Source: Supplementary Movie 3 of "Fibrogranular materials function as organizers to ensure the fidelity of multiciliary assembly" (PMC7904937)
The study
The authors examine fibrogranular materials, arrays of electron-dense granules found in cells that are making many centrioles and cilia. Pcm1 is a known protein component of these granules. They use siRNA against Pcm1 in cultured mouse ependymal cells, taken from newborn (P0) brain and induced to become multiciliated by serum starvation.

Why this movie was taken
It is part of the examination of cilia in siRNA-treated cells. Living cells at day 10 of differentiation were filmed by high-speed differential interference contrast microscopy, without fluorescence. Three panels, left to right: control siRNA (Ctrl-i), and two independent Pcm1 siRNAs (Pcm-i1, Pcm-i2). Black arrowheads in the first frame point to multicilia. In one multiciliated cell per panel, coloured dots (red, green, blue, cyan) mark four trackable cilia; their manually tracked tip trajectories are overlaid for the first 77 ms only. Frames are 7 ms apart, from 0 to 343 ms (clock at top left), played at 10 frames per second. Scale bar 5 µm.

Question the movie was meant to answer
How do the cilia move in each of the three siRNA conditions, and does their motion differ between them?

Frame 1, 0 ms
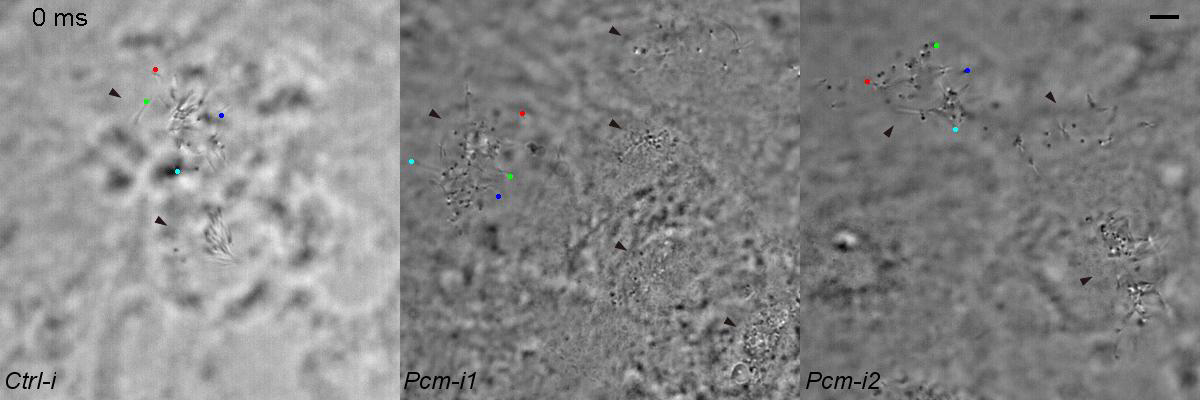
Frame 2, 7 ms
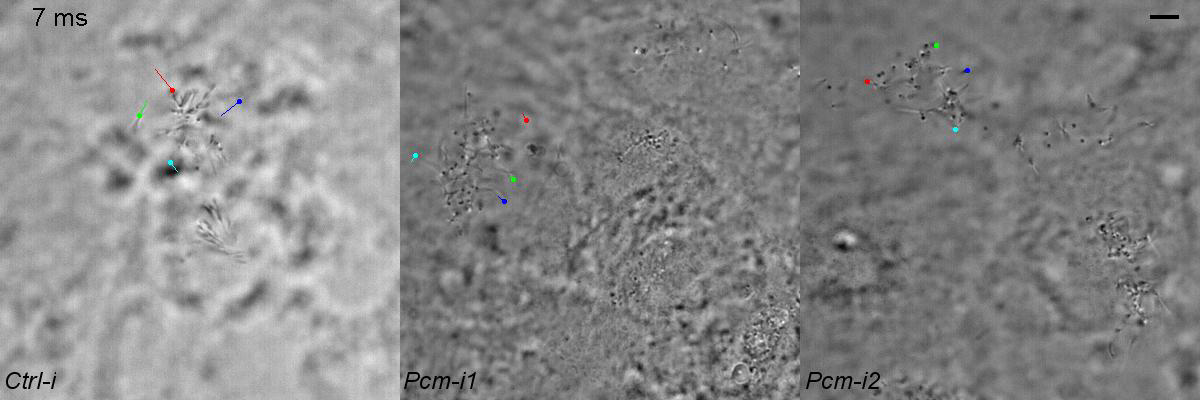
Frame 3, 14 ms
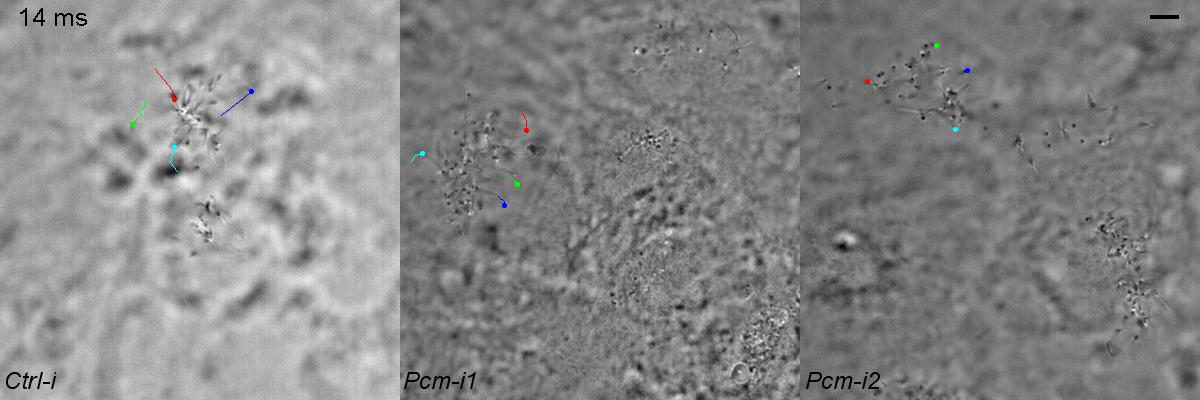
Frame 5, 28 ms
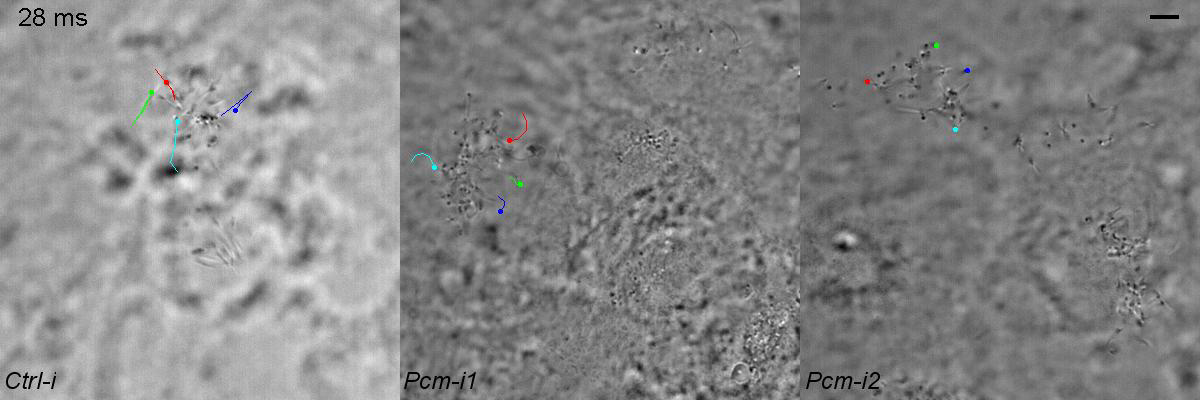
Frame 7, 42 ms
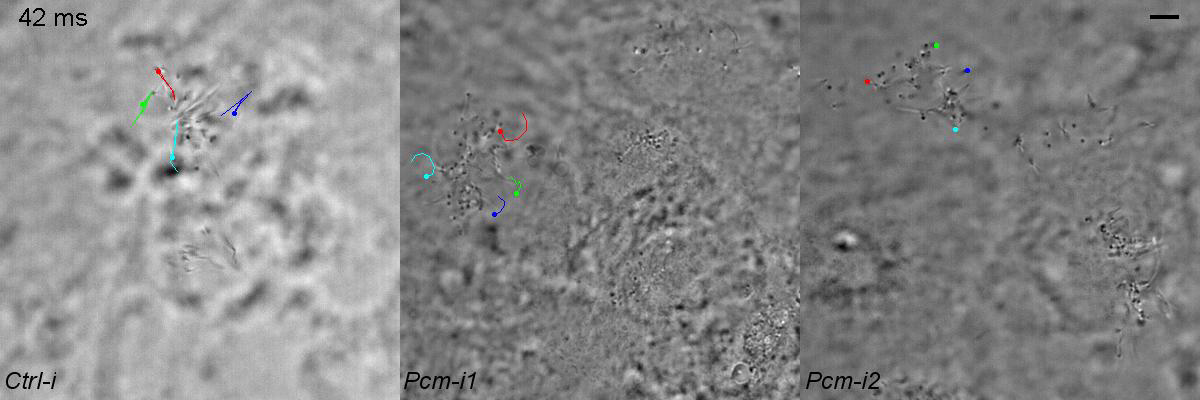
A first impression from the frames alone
Sparse tufts are still and dense tufts move. Seen: the marked Pcm-i2 tuft, the scattered cilia beside it and the upper Pcm-i1 cell have few, widely spaced cilia and stay nearly still. The denser tufts move (marked Pcm-i1, Pcm-i1 cell at the edge of the field, lower Pcm-i2 cells). The notes report mixed motility without linking it to cilium density. Inference: basal body output and axoneme motility may fall together with knockdown strength, or sparse cells may simply be at an earlier stage. The sample is only a handful of cells, and moving shafts may make a tuft look denser.

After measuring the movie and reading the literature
Crowded cilia tufts can be motionless too
In cells lacking the granule protein Pcm1, some cilia tufts beat and others stand still; the still ones in this movie tend to be more spread out, but closely packed still tufts and a loose beating tuft break the proposed rule, and too few cells are shown to establish even a trend.

First, what could not be tested: no cell has a Pcm1 level measured alongside cilium number and motility, and Movie 3 has only two control tufts, both moving. Cause is therefore untested here.

The still/moving split among Pcm1-siRNA tufts is real. Of nine tufts I outlined, five have motion indices of 0.07-0.11 and four have 0.25-0.63. Shifting a still group artificially by half a pixel doubles its score, so the measure is not blind.

The density half is partly there. With dots counted relative to each tuft's own contrast, and a cut chosen afterwards, seven of nine tufts follow the reader's rule. Two do not: a compact, largely still Pcm-i1 tuft that the reader omitted, and the marked Pcm-i1 tuft, which is loose and moves. The rank correlation is about 0.5 and not significant (p about 0.15). 'Few cilia' is wrong for the marked Pcm-i2 tuft: it has 28 in-focus dots against 20-25 in its moving neighbours, but spread over more than twice the area.

Other movies break the strict rule. In Movie 5, one of three GFP-positive Pcm-i1 cells is still. Its Centrin1-GFP dots, counted independently of movement, number 30-45, against 30-42 in a moving cell, at equal or higher density. In Movie 4, ten of ten boxed Pcm1-shRNA airway regions are mostly still (static fraction 0.70-0.94), including dense carpets, against 0.16-0.34 in four of five control boxes.

Two Movie 4 results go the other way. Within those ten boxes, denser GFP dots accompanied more movement (rho -0.66, p 0.04, uncorrected, overlapping boxes, crude counts). And one control box with sparse cilia is still (0.94), which leaves control against depleted at p 0.055 and suggests sparse still cells need not lack Pcm1. A loose association is thus not excluded.

The source paper reports mixed motility, including immotility, with no significant change in basal-body number and frequent axoneme defects. It did not count cilia, and no figure seen relates density to motility per cell. The nearest paper, a Pcm1 knockout study, reports fewer cilia and slow, uncoordinated beating as population figures. Only a per-cell link would be new, and these cells do not establish it.

Limits: tuft outlines are mine, dot counts depend on threshold, and out-of-focus cilia above the still Movie 5 cell cannot be ruled out.

Verdict: mixed motility is real and published; 'sparse still, dense moving' fails as a rule and is unproven as a trend.

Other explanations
1. Knockdown dose lowers both cilium number and motility (about 5%). For: 7 of 9 tufts in Movie 3. Against: mean basal-body number not significantly changed; in Movie 5 equal dot counts go with opposite motility. No per-cell Pcm1 level, so not tested directly.
2. Still, loose tufts are immature or delayed (about 7%). For: knockout cells show delayed centriole biogenesis and form fewer cilia. Against: long shafts in still tufts; compact still tufts. Age per cell is unknown.
3. A real but loose link between spacing of basal bodies and stillness (about 10%). For: spread still tufts in Pcm-i2; Movie 4 rho -0.66; disrupted translational polarity in the knockout. Against: 2 of 9 in Movie 3 and the Movie 5 cell; pooled Movies 3 and 5 density rho 0.02, p 0.93 (fixed threshold).
4. Imaging (about 3%): moving shafts inflate dots, or dots in still tufts are basal bodies under out-of-focus cilia. Cannot be excluded for the Movie 5 still cell; does not explain visibly still shafts in Pcm-i2 or flat Pcm-i2 kymographs in Fig. 3e.

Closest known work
Nearest: PMC9998092 (opened). Same: Pcm1 loss in cultured ependymal cells gives fewer cilia and slow, uncoordinated beating; normal final centriole number, delayed biogenesis. Differs: knockout, days 14-16, population figures, no per-cell link in the passages read. What would be left as new is only that per-cell link, which these movies do not establish.
PMC7904937 (source, opened): mixed abnormal motility and unchanged basal-body number, not related per cell.
PMC7790191 (opened): density of ependymal cilia affects alignment to flow; wild-type, alignment and not loss of beating.
PMC8490363 (abstract only): central-pair loss gives rotatory beat.

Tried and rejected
Low-threshold dot count marked background. Panel-scaled threshold undercounts low-contrast dense tufts such as Movie 5 left (3.7 dots); replaced by relative thresholds, which themselves vary with setting. Movie 4 temporal CV (0.13 against 0.19) depends on brightness and noise, so it was replaced by a noise-independent static fraction. Frequency from 259 ms is too coarse.

